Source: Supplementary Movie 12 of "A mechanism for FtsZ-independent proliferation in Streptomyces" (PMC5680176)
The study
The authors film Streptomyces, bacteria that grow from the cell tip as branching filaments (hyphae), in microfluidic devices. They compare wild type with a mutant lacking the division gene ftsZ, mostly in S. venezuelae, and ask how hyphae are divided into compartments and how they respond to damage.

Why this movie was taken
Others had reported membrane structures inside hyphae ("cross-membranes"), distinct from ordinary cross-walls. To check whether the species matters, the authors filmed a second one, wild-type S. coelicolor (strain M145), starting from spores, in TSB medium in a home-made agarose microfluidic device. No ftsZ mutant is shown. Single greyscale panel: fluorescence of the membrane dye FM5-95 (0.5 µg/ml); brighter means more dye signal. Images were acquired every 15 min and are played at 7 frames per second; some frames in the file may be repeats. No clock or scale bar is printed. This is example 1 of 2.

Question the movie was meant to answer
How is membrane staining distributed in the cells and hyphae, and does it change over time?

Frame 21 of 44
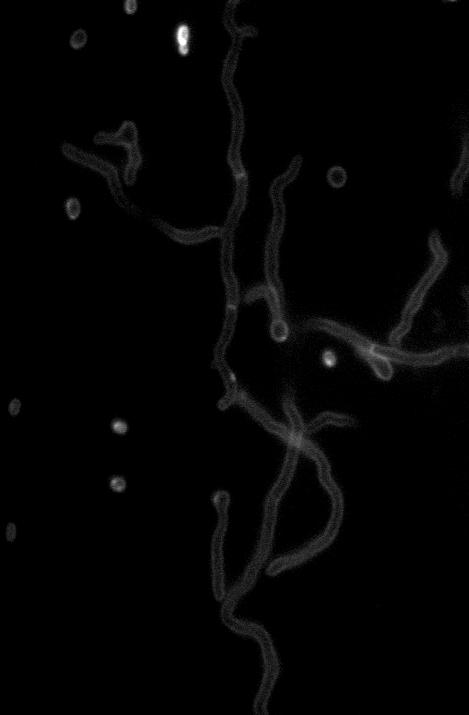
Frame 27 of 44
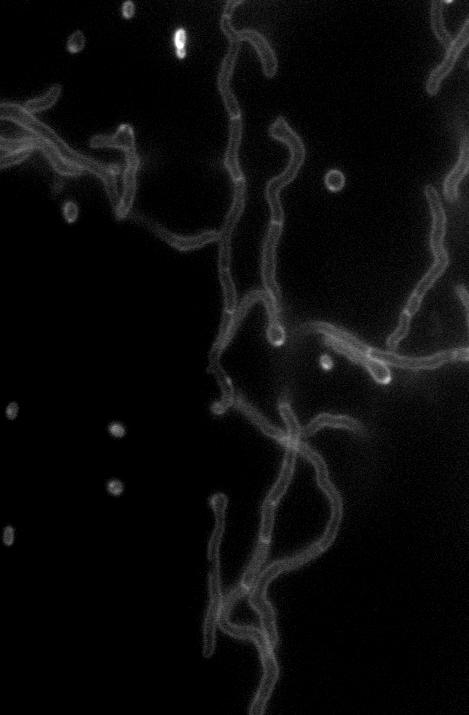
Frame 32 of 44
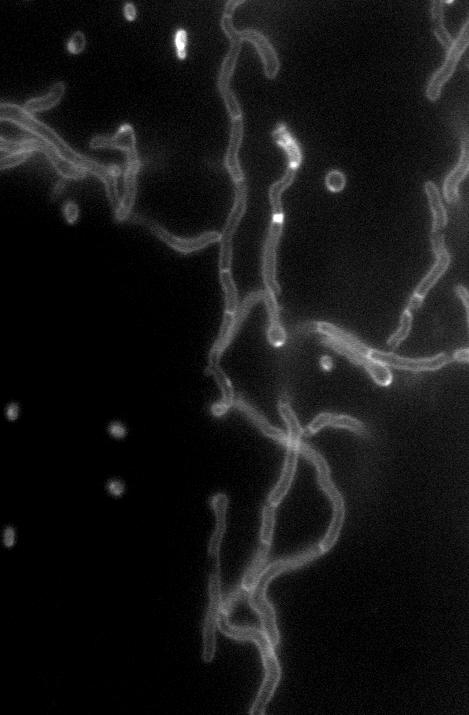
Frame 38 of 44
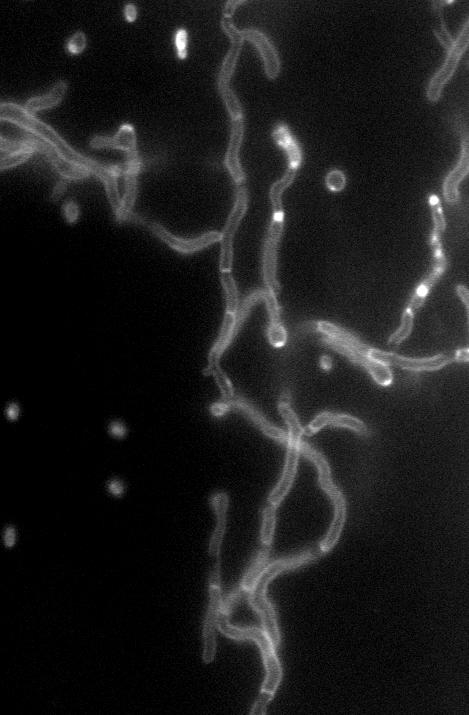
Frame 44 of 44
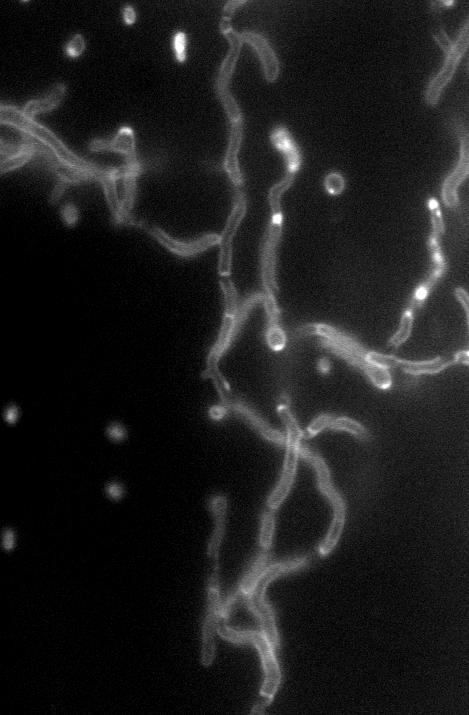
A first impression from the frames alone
Failed compartment splits into a bright apical mass, a dim narrow middle that keeps its outline, and a full-width plug. Seen: between frames 29 and 30 the compartment turns into a grainy bright mass at the blunt tip, ending in a bright spot, then a dim, thinner middle segment, then a block-like plug against the band. This arrangement persists to frame 44. Simple lysis would be expected to leave an empty ghost. Two bright boundaries around an outlined middle could instead mean that membrane resealed a stretch of cytoplasm inside a damaged hypha, making a membrane partition that is not an ordinary cross-wall. This is inference: the middle may be only an emptied wall with membrane debris at each end, and it never grows.

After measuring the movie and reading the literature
Dying hyphal compartment shrinks and its membrane clumps
One end compartment of a bacterial filament abruptly shrank and its membrane dye gathered into a bright tip mass and a bright plug with a dimmer narrow stretch between them, which looks like the ordinary collapse of a dying compartment that the authors already describe.

What cannot be tested comes first: this movie has only a membrane dye, so loss of cytoplasm, permeability and death are inferred.

The described event is real. In the upper germling the end compartment is an even, two-edged tube until frame 29. In frame 30 its dye has rearranged into a grainy mass at the tip ending in a brighter spot, a narrower outlined stretch, and a square plug on the tip side of a band that had appeared at frame 27. The layout then stays fixed.

The compartment shortened by about 15% and its middle narrowed by about 13% in one interval, while the compartment across the band kept its width. Dye rose 1.6-fold in one step and stopped. The middle gained 25% dye per unit length, so it is dim only beside the clumps. I then measured two more collapses, in the right branch and in Movie 13. Narrowing occurred in 3 of 3 events and in none of 3 usable control stretches; a fourth was too noisy. Beading inflates the narrowing in those two. Contraction without recovery is what loss of turgor predicts.

The first reader suggested that membrane resealed a stretch of cytoplasm. A healthy sealed stretch should have kept its width; this one shrank, never grew and never recovered. Nor should lysis leave an empty ghost in a membrane dye, which marks what remains; the authors note that lysis often increases staining.

One measurement goes against a flat dismissal. In the file listed as Movie 8, a branch beyond a new plug narrowed by only 6%, held that width for nine frames and then collapsed separately. A plug can therefore coincide with delayed failure. That is one branch, in another species, and it did not visibly extend before it failed. The file also appears to show a colony without cross-walls, despite its description, so I rest nothing on its genotype.

The source paper reports this class of event. It cites Movies 12 and 13 for cross-membrane-like structures seen only in cells that 'appeared to have shrunk abruptly' and reads such structures as products of cell death. Fig. 2c shows nearly the same layout, Supplementary Fig. 4a a before-and-after pair in this species, and Supplementary Fig. 3 their absence from segments without signs of lysis. Two earlier papers read membrane assemblies as barriers; nothing here supports that for this hypha.

What I add is numbers for three events in S. coelicolor. A slack, briefly sealed remnant is not excluded; I see no evidence of a living one.

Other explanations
1. Membrane reseals a stretch of cytoplasm: living middle about 2%, briefly sealed but slack and non-growing about 4%. For: two bright boundaries, lasting outline. Also for: in the file listed as Movie 8, a branch beyond a newly formed plug narrowed only 6% (13.25 to 12.5 px), stayed at 12.0-12.5 px for 9 frames (51-59) and collapsed separately at frame 60 (9.0 px). So that stretch outlasted the plug by about 2 h, which suggests a plug can go with delayed failure. Against: that branch did not visibly extend in frames 49-56 (leftmost point 120-123 px; frames 57 and 59 mistracked), it is 1 branch in another species, and it failed. In the present hypha the middle narrowed 13% at once and neither recovered nor grew.
2. Osmotic retraction without death: about 5%. For: contraction with membrane gathering. Against: one compartment only, 3 of 3 usable controls unchanged, no recovery in 14 frames (about 3.5 h if none are repeats).
3. Cross-membranes present before and merely brightened: about 1%. Only the one thin band is visible in frames 26-29.
4. Focus, drift or display scaling: under 1%.

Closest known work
PMC5680176 (source; opened): nearest. Same event class, same movie cited, same reading. Left as new: only numbers for shrinkage and dye in this hypha.
PMC4990651 (passages opened): S. coelicolor; alternating strongly FM5-95-stained, electron-lucent and weakly stained, electron-dense segments, read as cross-membrane subcompartments with programmed cell death. Same dye and species; not a live collapse.
PMC4909990 (passages opened): membrane assemblies as barriers, 29% impermeable by FRAP. Proposes the functional reading; not a collapse.
PMC8748795 (passages opened): frequent lysis in sepX mutants lacking cross-walls; no matching layout in those passages.

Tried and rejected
Drift, focus and global brightness as cause: rejected. Control position lines at the end of a check and the 'Yleg' trace in a check: unusable. Fourth control stretch in a check: too noisy. My first, single-site widths for the branch beyond a plug gave 12.0 to 11.0 px; 18-19 sites give a smaller drop, 13.25 to 12.5, so my earlier statement that it clearly lost turgor at plug formation is withdrawn.

